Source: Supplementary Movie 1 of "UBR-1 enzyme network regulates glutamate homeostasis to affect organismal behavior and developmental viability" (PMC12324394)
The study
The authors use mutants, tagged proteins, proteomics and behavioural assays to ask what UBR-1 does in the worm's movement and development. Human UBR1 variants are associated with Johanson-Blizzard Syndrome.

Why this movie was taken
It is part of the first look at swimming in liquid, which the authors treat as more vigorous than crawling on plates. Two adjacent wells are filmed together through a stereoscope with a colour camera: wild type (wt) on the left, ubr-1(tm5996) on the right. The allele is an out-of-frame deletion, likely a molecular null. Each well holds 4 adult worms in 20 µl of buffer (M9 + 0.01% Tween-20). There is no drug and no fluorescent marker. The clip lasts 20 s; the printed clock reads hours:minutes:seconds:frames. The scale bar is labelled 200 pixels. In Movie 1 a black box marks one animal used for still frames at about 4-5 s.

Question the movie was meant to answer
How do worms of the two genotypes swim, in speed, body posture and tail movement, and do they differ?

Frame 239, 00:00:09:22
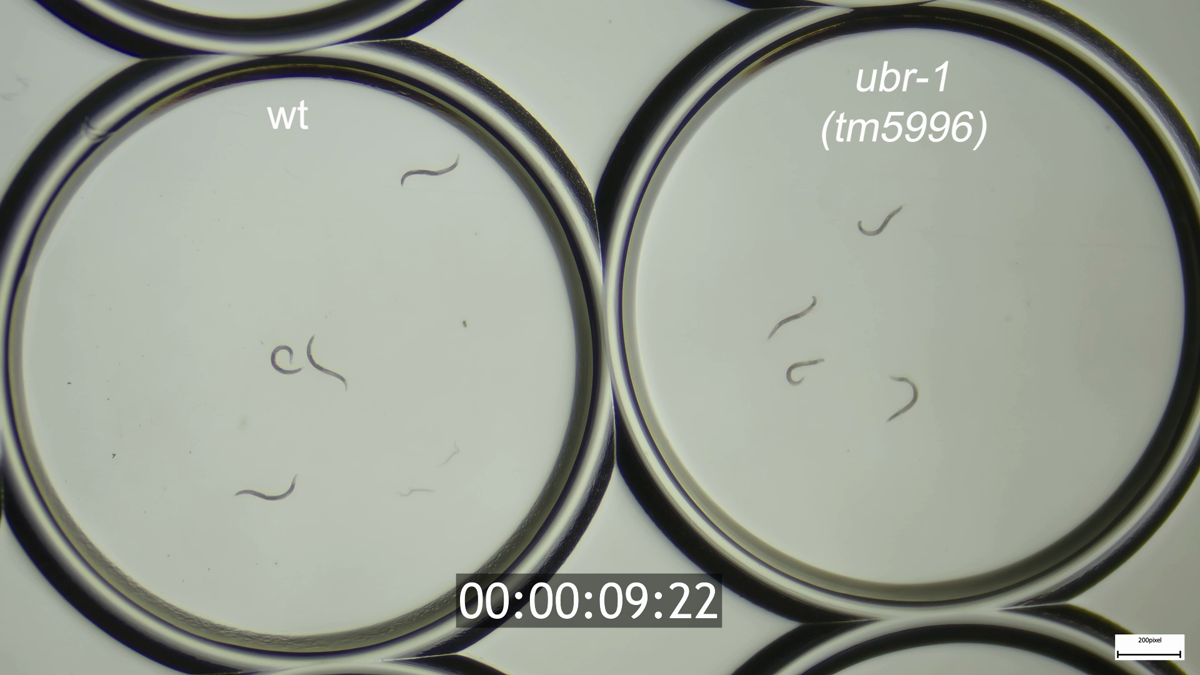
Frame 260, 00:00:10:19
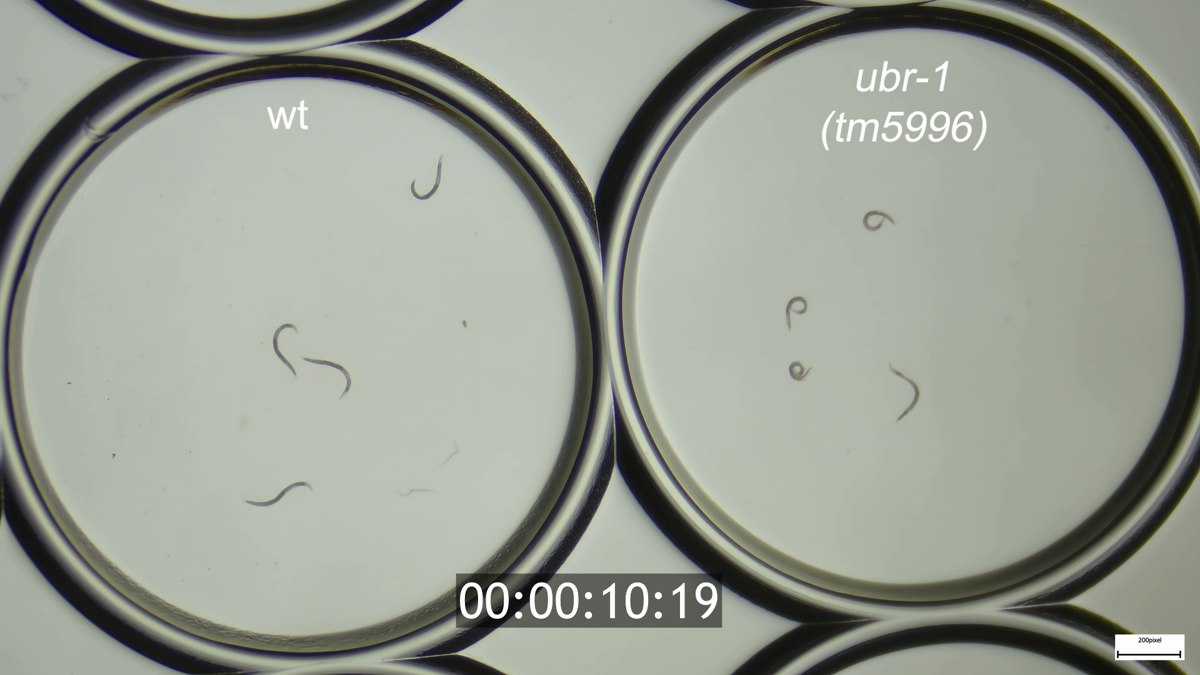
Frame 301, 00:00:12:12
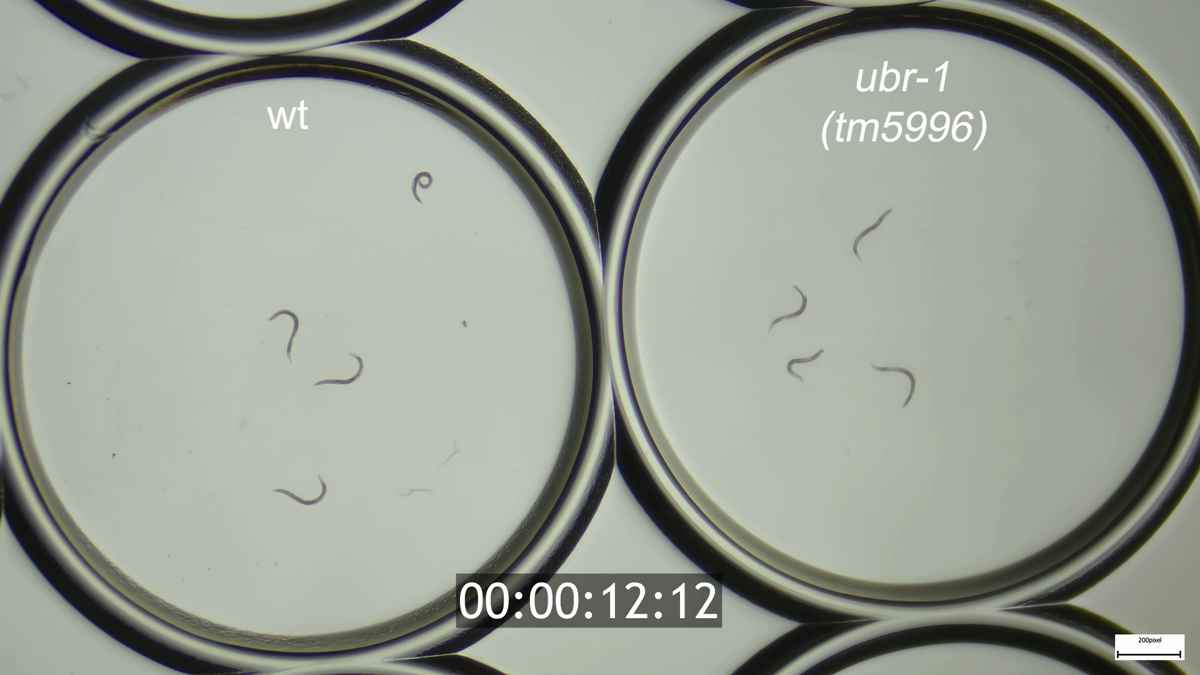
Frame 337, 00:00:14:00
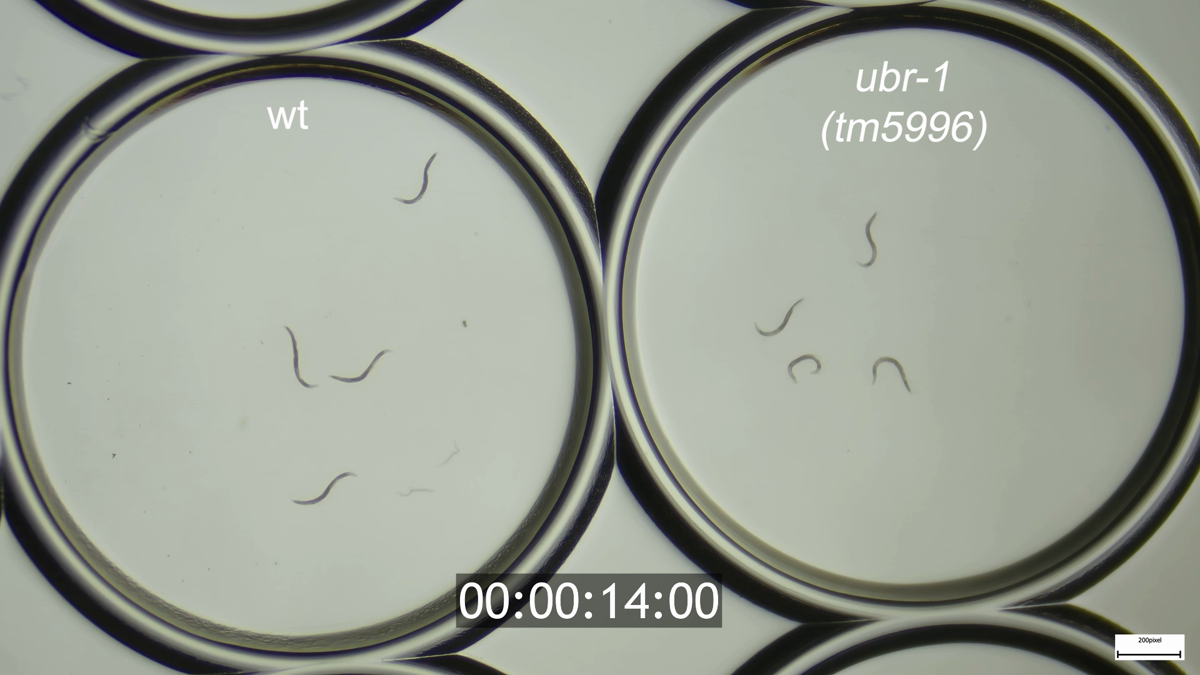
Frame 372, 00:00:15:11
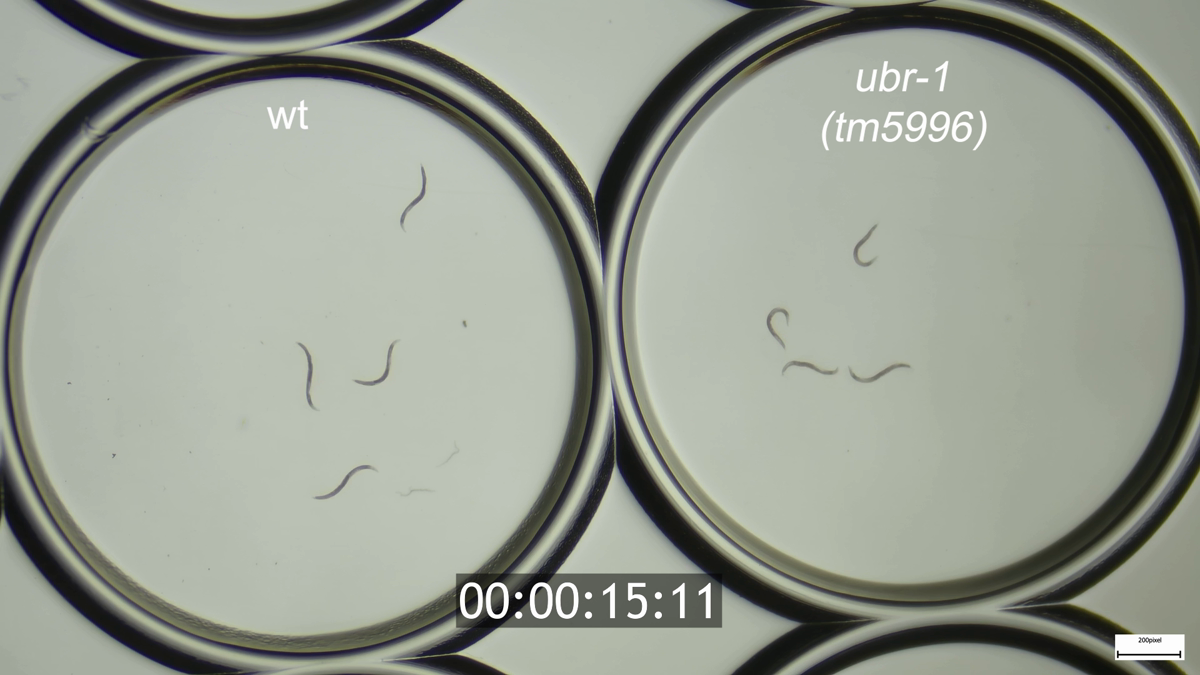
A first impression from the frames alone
The swimming direction switches from backward to forward without resetting the tail. Seen: the long hook begins as a tail-led bend during a slow reversal, persists through a ring of about 1.5 s, and is still on the same side when waves start at the head. Known: in C. elegans backward and forward movement rely mainly on A-type and B-type motor neurons, respectively. Inference: the posterior body may remain in a backward-type state while the anterior body has entered the forward state, a mixed command state within one animal. The wild-type worm by the wall also ends a reversal in a coil, but then swims forward with its whole body.

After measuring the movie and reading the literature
Mutant worm swims forward with tail still hooked
After a slow backward bout ending in a coil, one of eight filmed ubr-1 mutant worms swam forward with its front half while its rear stayed bent to one side for almost five seconds, whereas wild-type worms mostly release such a bend within about half a second.

When C. elegans backs up, bends run from tail to head. The bout often ends in a tight coil, and then the head starts waves that sweep the whole body. The reader claimed that in one ubr-1 mutant the front made this switch and the tail did not, and proposed that its rear was still under backward command.

The second part cannot be decided here. It needs recordings from posterior motor neurons, and this is a bright-field movie. The one indirect test went against it: if the rear were still running the backward rhythm, tail-to-head waves might continue there, but after frame 289 the rear bend is static or creeps tailward. A steady hold without rhythm remains possible.

The posture sequence is real, in 1 of 8 filmed ubr-1 worms. In frames 199-247 the lower-left mutant makes tail-to-head bends almost in place; the new tail bend is visible by about frame 200, earlier than reported. It closes into a loop for about 1.7 s. From frame 290 waves start at the head and it moves slowly forward. The rear keeps its earlier side in every traced frame until about 403, at least 4.7 s, while the front changes side seven times. Its longest one-sided run is 115 frames; the next worm has 41 and the wild-type maximum is 32.

Is this tied to reversal? Measured as the time for the rear bend to halve after a coil, two mutant coils after a reversal took 72 and 30 frames, eleven mutant coils without one took 3-14, two wild-type coils after a reversal took 10 and 5, and nine of ten other wild-type coils took 5-10. That fits a failure to clear the bend at the switch, but only two mutant events carry it, the split was made after looking, and in the second worm the reversal waves stop a little before the coil. By zero-crossing the groups overlap: one wild-type event reads 39 and the top mutant reads 23 without any reversal seen. The main worm was curled and slow throughout and may be unwell, and its hold ends as it meets a neighbour.

The source paper reports uncoordinated tail movement in swimming ubr-1 worms and shows stills of another animal; the figures and supplements I viewed plot speed and tracks, not this switch. The nearest paper opened describes long, stiff ubr-1 reversals on plates with synchronised A neurons; another describes 'kinkers' whose front and rear compete. What is left as new is one strong and one weak case of a brief hold across the switch in liquid. Counting such holds in the authors' 5-minute recordings is the next step.

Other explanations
(a) Rear stays in a backward (A-motor-neuron) command state, the reader's view (about 20%). For: the bend began in a reversal; published synchronised A neurons in ubr-1 reversals; A/B competition in kinkers. Against: no posterior tail-to-head waves after 289; bend drifts tailward. A steady, non-rhythmic hold is not excluded.
(b) One sick or injured animal (about 30%). For: uL2 was curled and slow throughout, its earlier mid-reversal coils also released slowly (half-decay 27 and 10), and it is 1 of 8. Against: weaker case in uA.
(c) General ubr-1 tail-coordination defect, not tied to reversal (about 30%, overlaps with the best reading). For: uTop holds a flagged tail bend in windows 84 and 96 after a coil with no reversal seen, zero-crossing 23; this partly meets the reader's refuter. Against: its half-decay is 12, and 11 of 11 no-reversal ubr-1 coils half-decay within 14 frames.
(d) Ordinary omega turn (about 5%): wild-type reversal-coils wA and wC clear with half-decay 10 and 5.
(e) Tracking, head/tail swap or contact (below 5%).
Probabilities overlap and need not add to 100%.

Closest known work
Nearest opened: PMC5931689 (Chitturi 2018; passages). ubr-1 reversals on plates are longer and stiff, A motor neurons (VA10, VA11, DA7) synchronised, rescue in premotor interneurons; forward bending mildly affected or unchanged. Same: gene and a reversal-linked bending defect. Different: plates, reduced bending, and no carry-over into forward movement in the passages read.
PMC5780044 (Gao 2018; passages): worms without premotor interneurons are 'kinkers', head and tail bends antagonistic, attributed to competing forward and reversal motor neurons (credited to Kawano 2011, not opened). Same: front and rear in different motor states. Different: lasting ablation state, not a transient hold after a coil.
PMC11961118 (passages): mentions stiff ubr-1 reversals only.
PMC6062986, PMC3614513 (search openings only): reversal-coupled omega turns are normal.
Left as new: a transient hold of the rear bend across a reversal-to-forward switch in liquid, 1 strong and 1 weak event.

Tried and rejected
Posterior backward rhythm after the ring: not found; the same measure does find tail-to-head waves in wA frames 168-275 and uA 132-250. 
Wild-type control gap: two Movie 1 wild-type worms lost after about frame 150 were re-tracked from about 200 to 479 (wB2, wC2), giving four more wild-type coils, none after a reversal by the lag test; frames 150-200 stay untraced for them. 
Zero-crossing as the release measure: kept, but it is inflated by untraced frames (uTop gap 169-177, wC2 gap 412-434), so half-decay was added. 
uL2 gaps 166-199 lie inside the reversal and gap 308-317 lies inside the same hold; none is counted as a separate release event. uC gap 418-423 has almost no posterior bend at exit (0.9) and is uninformative though counted in the 11. 
Curvature inside the ring could not be traced; continuity there rests on matching end profiles, bend side and stills. 
'Peak at' columns in a check have the wrong sign and were not used.

